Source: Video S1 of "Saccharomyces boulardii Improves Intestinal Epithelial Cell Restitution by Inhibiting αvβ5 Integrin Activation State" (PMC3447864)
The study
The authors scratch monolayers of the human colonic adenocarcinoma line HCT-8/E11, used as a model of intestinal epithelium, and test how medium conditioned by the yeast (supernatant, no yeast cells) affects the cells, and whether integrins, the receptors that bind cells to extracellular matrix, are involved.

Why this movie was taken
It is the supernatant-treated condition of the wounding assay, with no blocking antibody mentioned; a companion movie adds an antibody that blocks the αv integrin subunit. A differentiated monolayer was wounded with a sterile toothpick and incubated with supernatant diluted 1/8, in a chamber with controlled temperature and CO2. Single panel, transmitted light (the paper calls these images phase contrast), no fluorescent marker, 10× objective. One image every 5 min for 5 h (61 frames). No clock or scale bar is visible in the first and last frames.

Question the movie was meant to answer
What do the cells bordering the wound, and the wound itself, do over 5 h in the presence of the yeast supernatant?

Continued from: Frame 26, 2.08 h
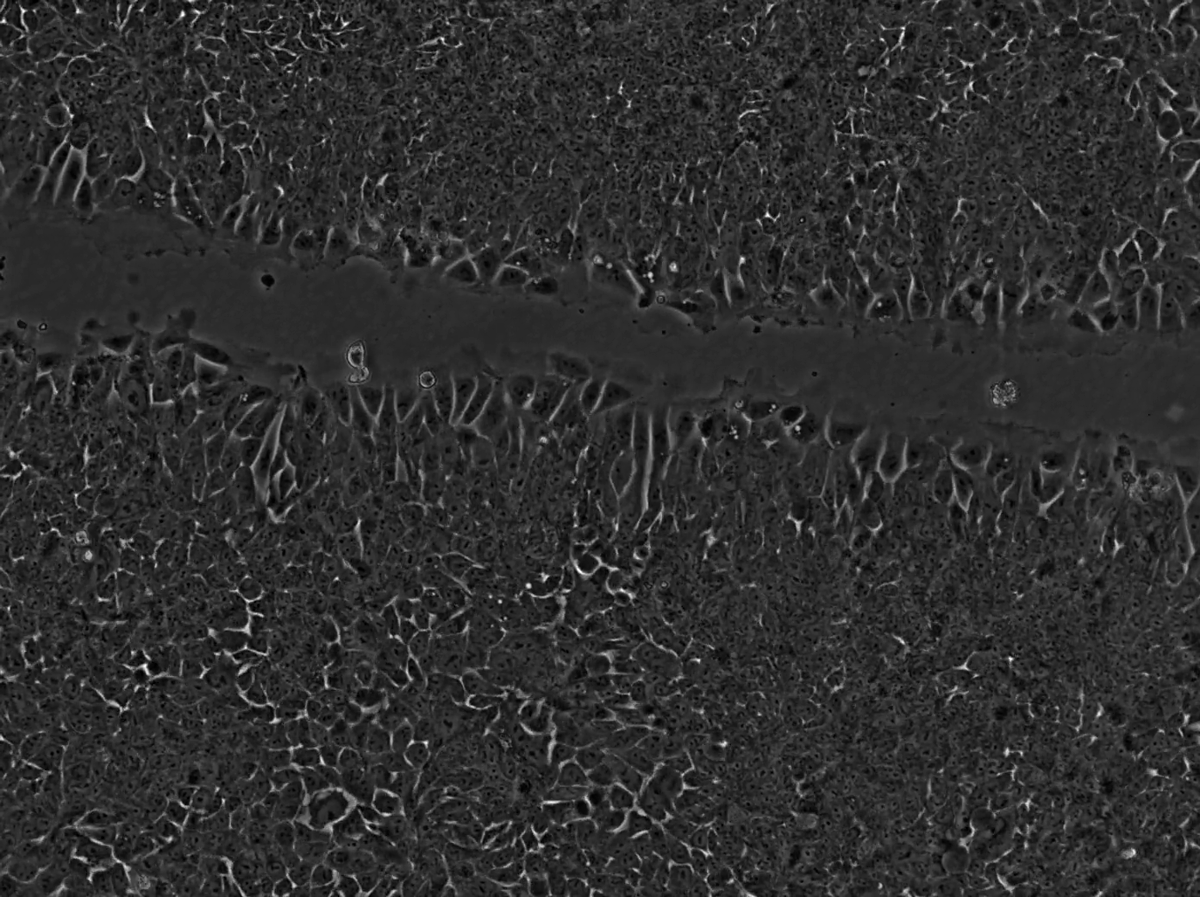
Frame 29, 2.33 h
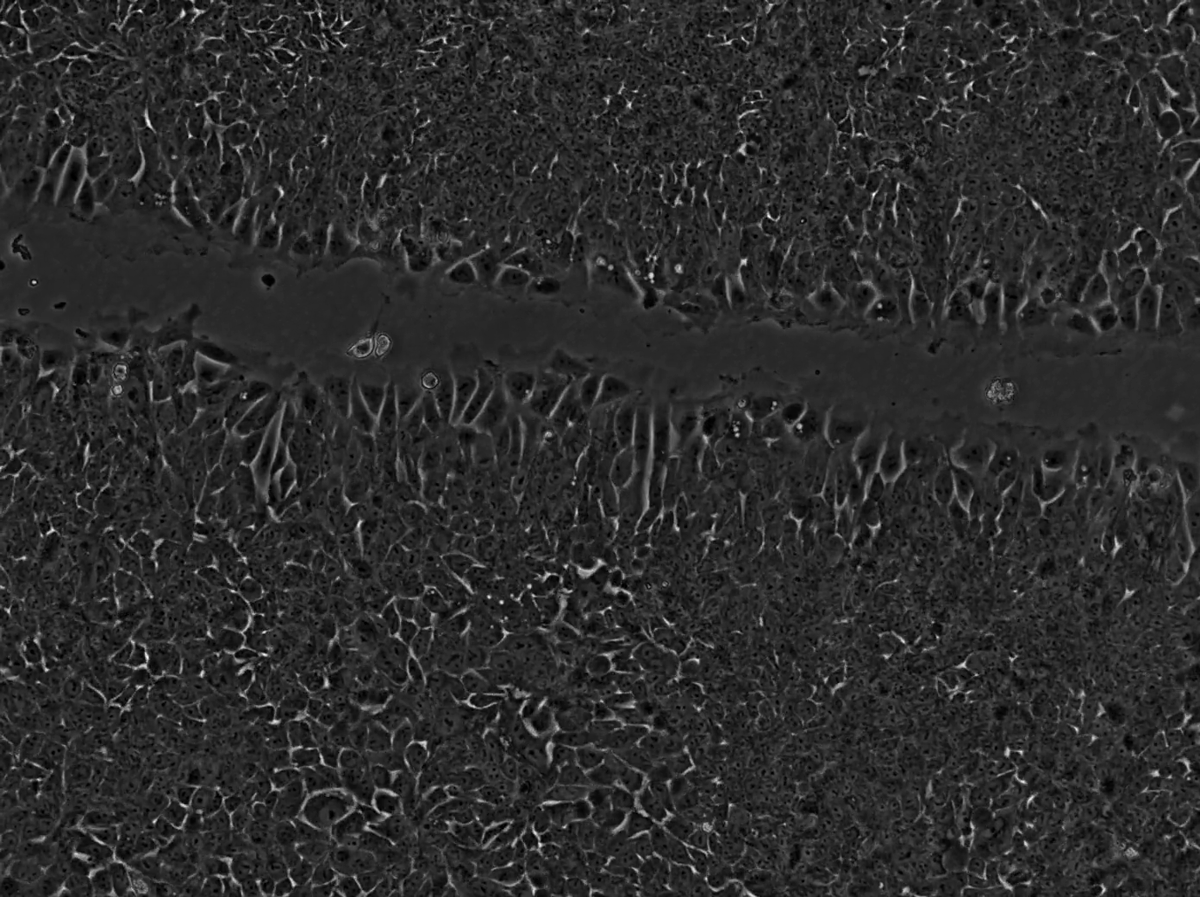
The border cells keep spreading, but they gain very little ground in these 15 min, as expected of slow restitution. On the lower front, one protruding lamella has become slightly more angular, while the gap is hardly narrower. The long wound-facing boundaries behind it keep their fan-like arrangement, so followers have not separated from leaders. The collapsed jagged remnant has shrunk to a faint trace, probably displaced or overgrown by spreading cells.

Deeper cells change more. Behind the lower left front, where the mosaic was mostly flat, they have gained a wider web of bright boundaries, part of a slow brightening across both sheets; thickening, contraction or slit opening could explain it, and tension relayed from the front remains a guess. Cells are also still dividing, as far as their shape shows: by 2.25 h, one enlarged cell in the lower sheet and one round, rimmed cell in the upper sheet had each been replaced by two dark profiles with a bright cleft. The dark, rimmed cluster nearby has partly lost its outlines, as daughters would when they flatten.

The drifting pair moved quickly, then slowed just behind the margin. The tailed bodies swung around nearly in place, supporting tethering over crawling.

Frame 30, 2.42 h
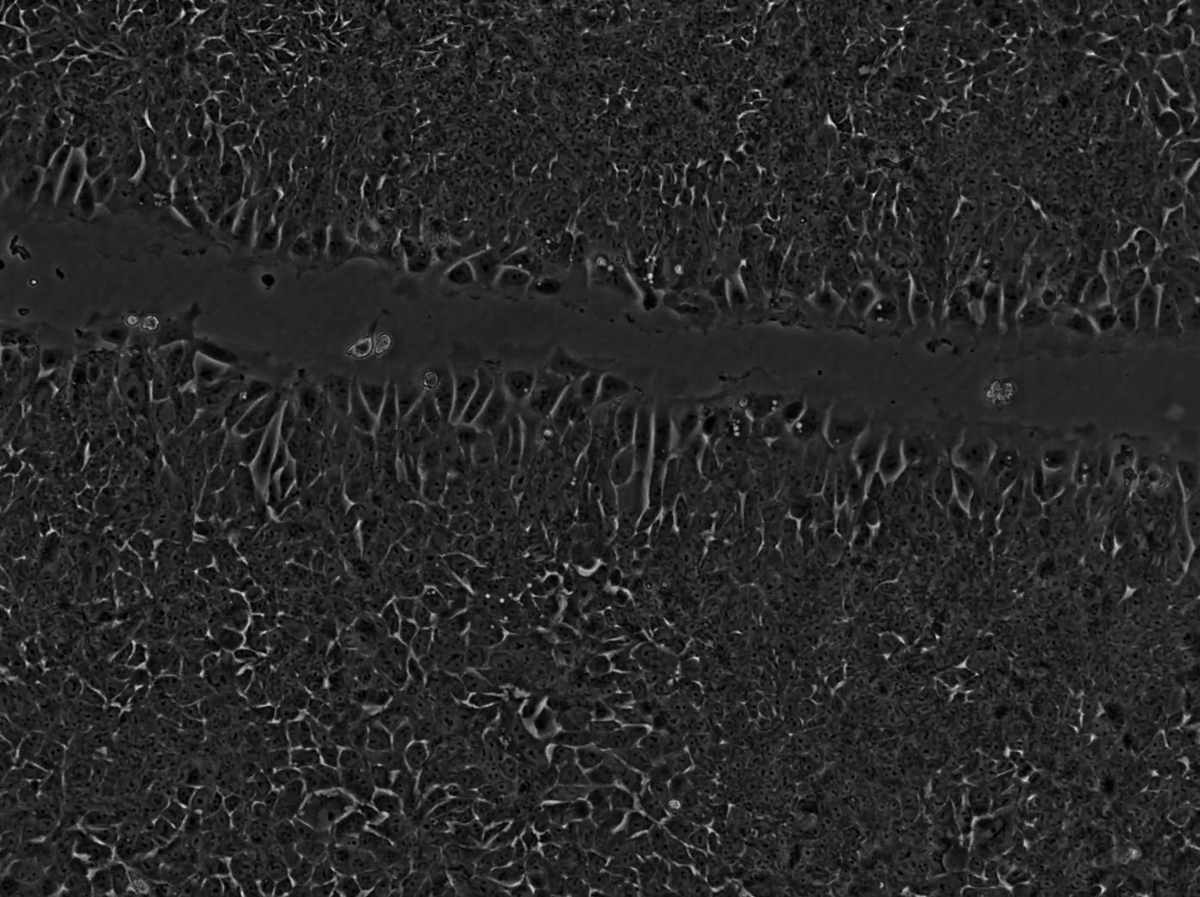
The border cells take no resolvable step in these 5 min. Both fronts keep their outlines, and the fan of long, wound-facing boundaries behind the lower margin is almost unchanged, so leaders and followers remain coupled. Slow restitution would give too small a step to see here, and the pause does not show that migration has stopped.

The faster changes are again deep in the lower sheet. One large, rimmed cell has lost part of its bright border, probably by flattening or closing against its neighbours. Two other cells seem to have entered cytokinesis within this interval: on the left, a round, rimmed cell has become two-lobed, and far to the right a rounded cell has turned into two dark halves separated by a bright band. Neither shows any movement toward the wound, so these look like individual cell divisions rather than part of the sheet's migration.

The drifting pair has crossed the lower margin into the gap and turned as it went, while the border cells beneath stayed put. This supports loose bodies carried over the epithelium, not cells leaving its front.

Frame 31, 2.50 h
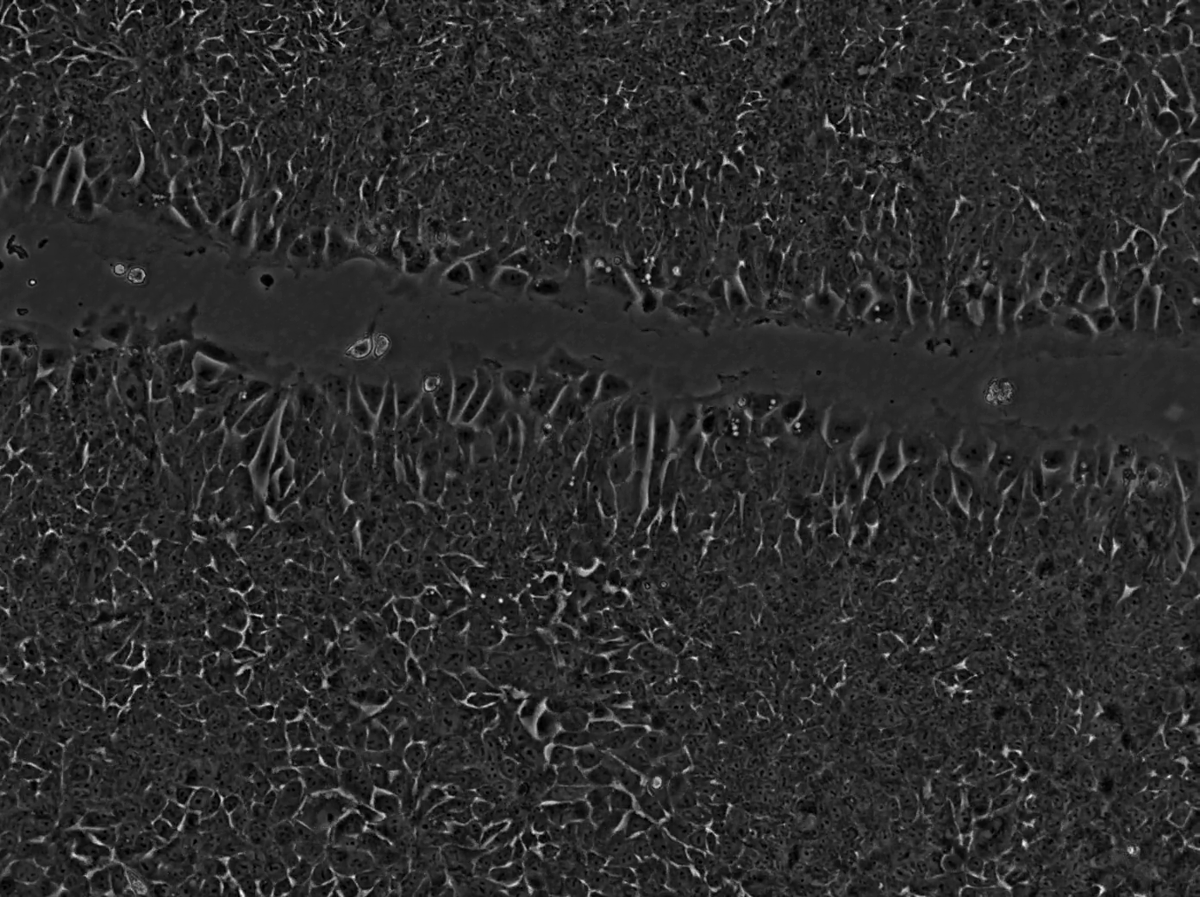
The border cells again take no resolvable step. Both margins and their thin lamellae keep their outlines, and the fan of long, wound-facing boundaries behind the lower front holds its shape. The leaders therefore remain coupled to their followers, and probably keep their lamellae anchored while moving too slowly to register in 5 min. The wound is about half its starting width.

Deeper in the lower sheet, the web of bright boundaries persists, so most cells have held their shape and contacts. Far to the right, the two dark halves of the cell that had just split stay side by side while their contrast weakens, as expected if daughter cells begin to flatten after division.

The drifting pair has moved further into the gap while the neighbouring front stayed put, again fitting loose bodies. The tailed bodies are still held nearly in place. A small round body at the lower margin has become brighter without advancing, perhaps by rounding or by shifting in focus.

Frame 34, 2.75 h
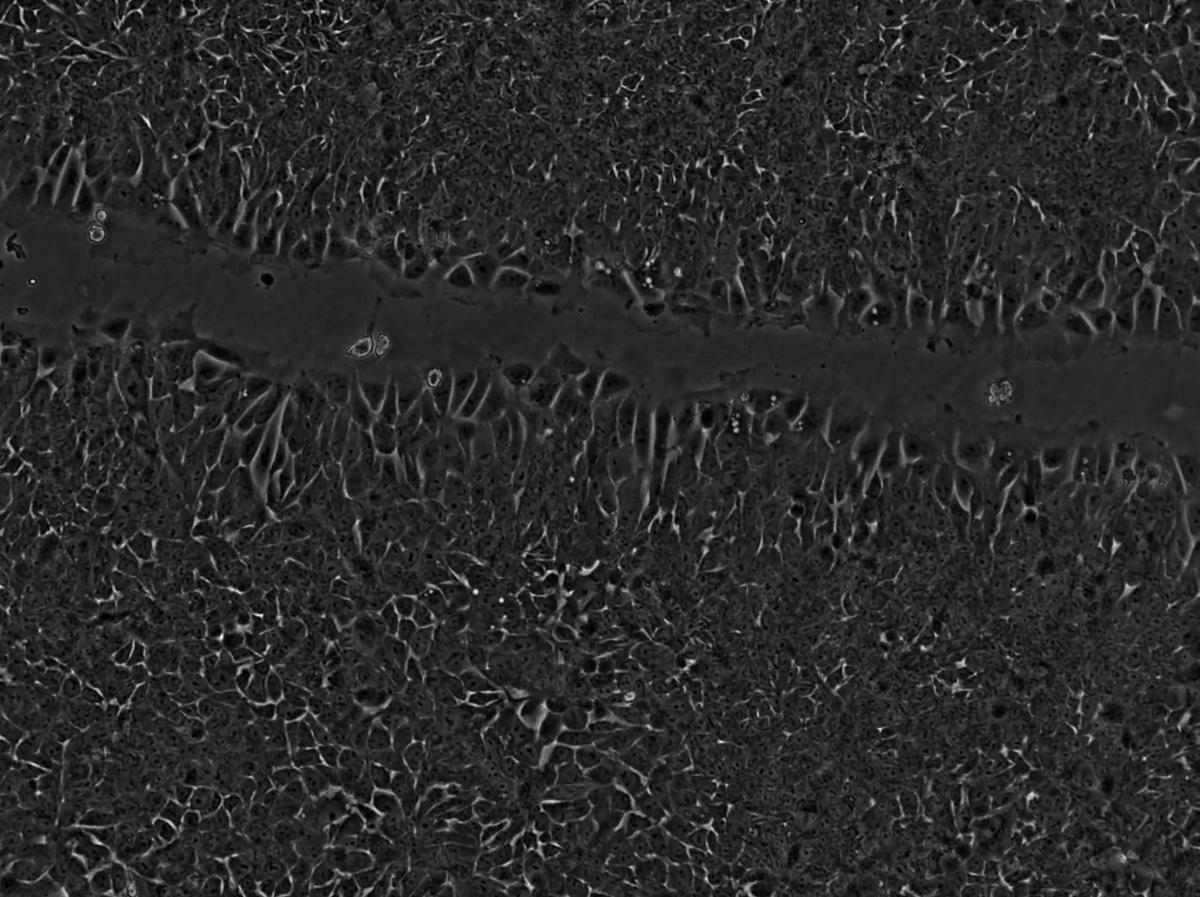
The border cells are still spreading slowly, and this time the clearest gain is on the upper margin. There, a shallow rounded lamellar edge has given way to a flat, more angular sheet reaching further into the gap, visible by 2.67 h and still present. The cell bodies behind it have hardly moved, so protrusion again precedes translocation. The lower front gains little and its fan of long boundaries persists, so followers remain coupled to leaders.

Just behind the lower front, a cell that was flat at 2.50 h had rounded up by 2.67 h and now stands out dark above a bright cup-shaped rim; similar dark, rimmed cells stand out further right along the same margin. Rounding for division is a good candidate, because elsewhere in the lower sheet round cells split into two dark profiles by 2.67 and 2.75 h, one of them only a few rows behind the right-hand front. Contraction, or slits opened under tension, would be the alternative for the cup-rimmed cell, which is still single.

The drifting pair crossed the gap quickly, then slowed and stopped at the upper margin, probably caught there. Another bright body drifted toward the wound over a largely stationary mosaic, again unlike sheet migration.

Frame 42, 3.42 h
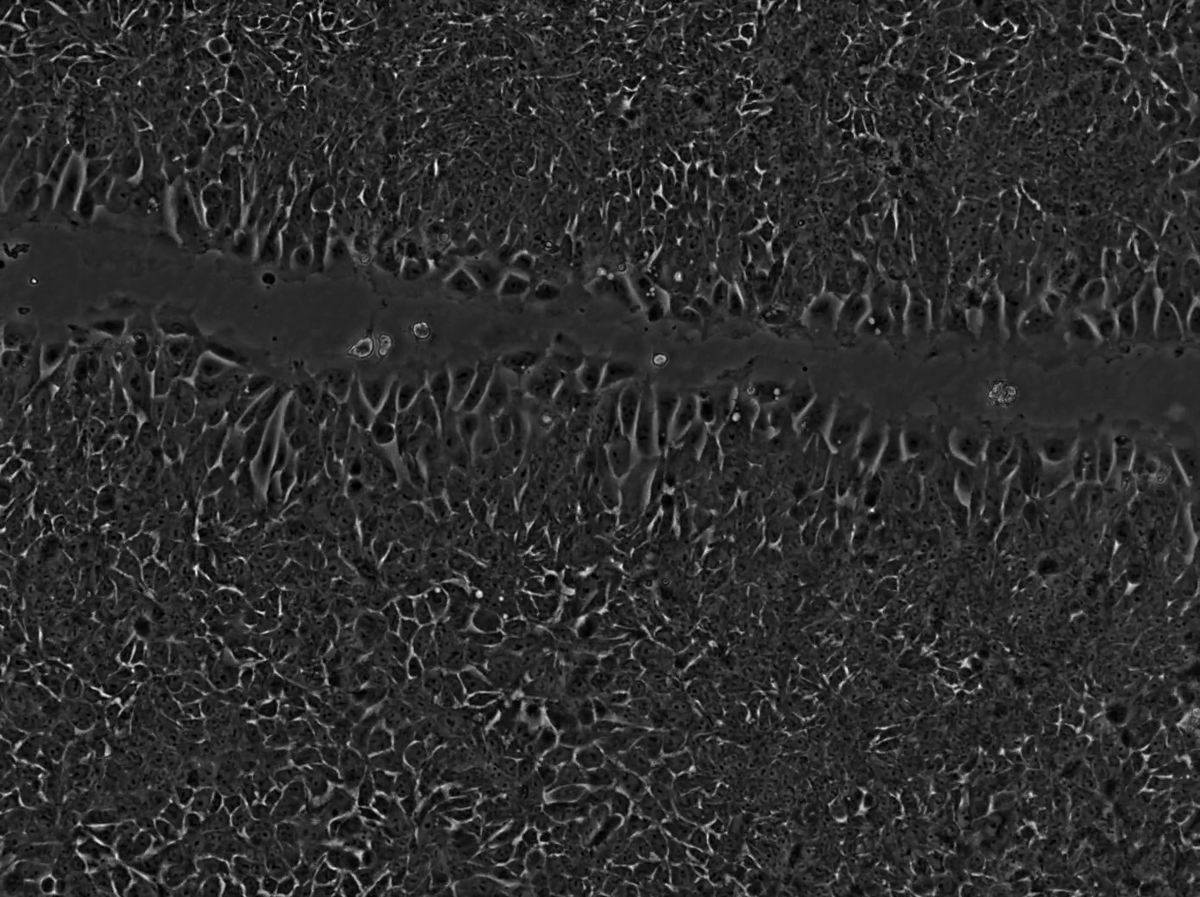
The border cells keep gaining ground slowly, probably by anchored protrusion with followers in tow, and the gap has now lost nearly 60% of its starting width. On the left of the lower front, cell outlines now lie within what was pale lamella, so bodies appear to be following protrusions.

Just behind this front, two smooth pale wedges have widened between the long boundaries, clear by 3.08 h and still present. Followers may have stretched and flattened, or tension may have opened slits between them; phase contrast cannot separate these. The cell with the cup-shaped rim has become rounder and darker but is still single, which keeps mitotic rounding open.

Cells in these moving rows divide as well. By 3.33 h three cells within a few rows of the lower front had each split into two dark profiles, stacked one ahead of the other toward the wound, and one in the upper sheet did so by 3.08 h. Deeper in, a large bright wedge beside a dark cell shrank as nearby outlines strengthened, probably by local closure.

The pair I thought caught at the upper margin had left by 3.00 h, so its attachment was temporary. The round body beside the lower front jumped into the gap, then stopped, while another drifted across the sheet into the wound. Both behave like loosely attached bodies, not leaders.

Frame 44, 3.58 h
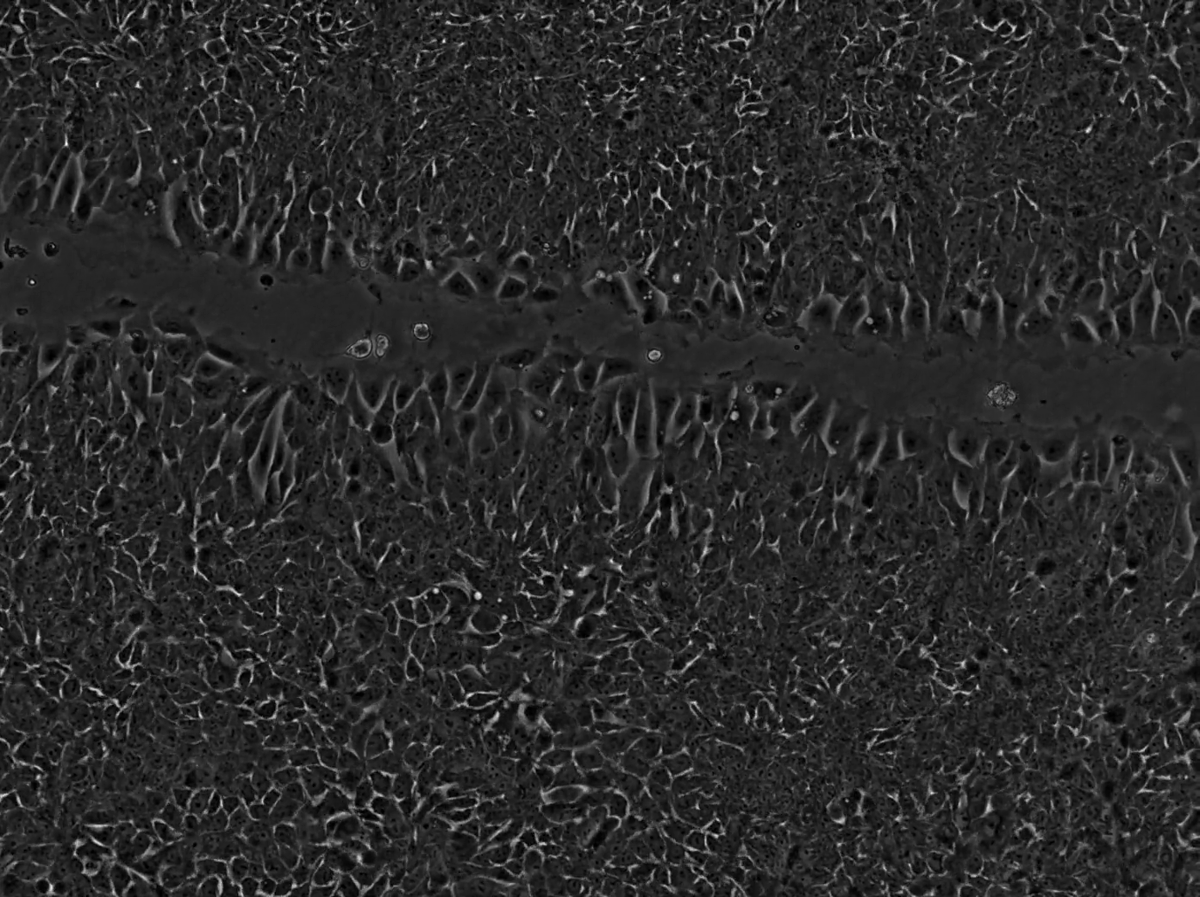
The border cells take no resolvable step in these 10 min. Both margins and the gap keep their shape, and the pale wedges and long boundaries behind the lower front persist, so followers remain coupled to leaders. This fits the slow, anchored spreading seen so far and does not show that migration has stopped. The dark cell with the cup-shaped rim stays round and single.

The clearest cell event is close behind the upper front. There, a follower darkened and by 3.50 h had become two dark profiles with a bright cleft between them, so a cell in the advancing rows has probably divided without breaking the sheet. Another cell, in the far right of the lower sheet, split in the same way by 3.58 h.

Deeper in the lower sheet, bright boundaries have been remodelled locally. One bright wedge has strengthened beside a cell below the left-centre front, while rims in other clusters have thinned, with no visible flow toward the wound.

A granular bright body entered over the far right of the lower sheet and moved toward the wound, crossing several cells that stayed put, which again fits drift. A dark round body appeared in the gap within one 5-min interval and is probably loose too, since no border cell extends to it.

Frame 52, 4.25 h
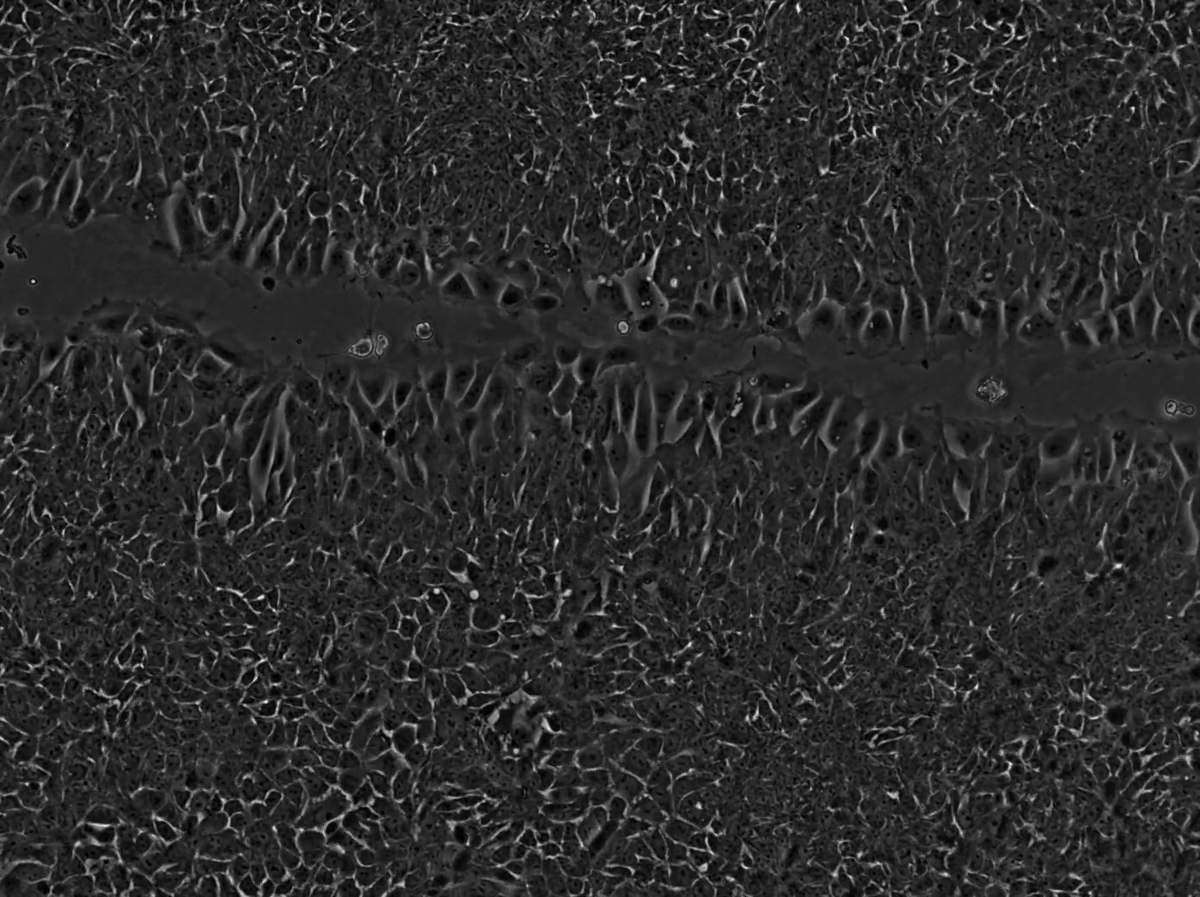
The border cells have closed in most along the central wound, where the gap is now narrowest. Under the middle of the upper margin, dark cell bodies now lie where mainly thin material lay, and flat sheets from both fronts approach each other without clearly meeting. Lamellae have probably established enough adhesion to bring bodies forward; elsewhere the gain is slight.

Beneath the lower front, followers remain coupled by long boundaries, and one of them has now divided. The left-centre cell with the cup-shaped rim, round since 2.67 h, became two-lobed at 4.08 h, and by 4.17 h two separate dark cells lay in its place. The pale wedge beside it has narrowed, while the central wedge persists. Rounding lasted nearly an hour and a half, long for a mitosis, so it may have begun as contraction or been slowed.

Deeper on the far right, one cell had a round, complete bright rim by 3.83 h, kept it until 4.08 h, and by 4.17 h was two smaller dark profiles separated by a short bright bar. This too is best read as mitotic rounding and cytokinesis, the bar marking the cleft between daughters.

The small round body crossed the gap, then stopped at the upper margin by about 4.00 h, probably caught there, as earlier drifters were.

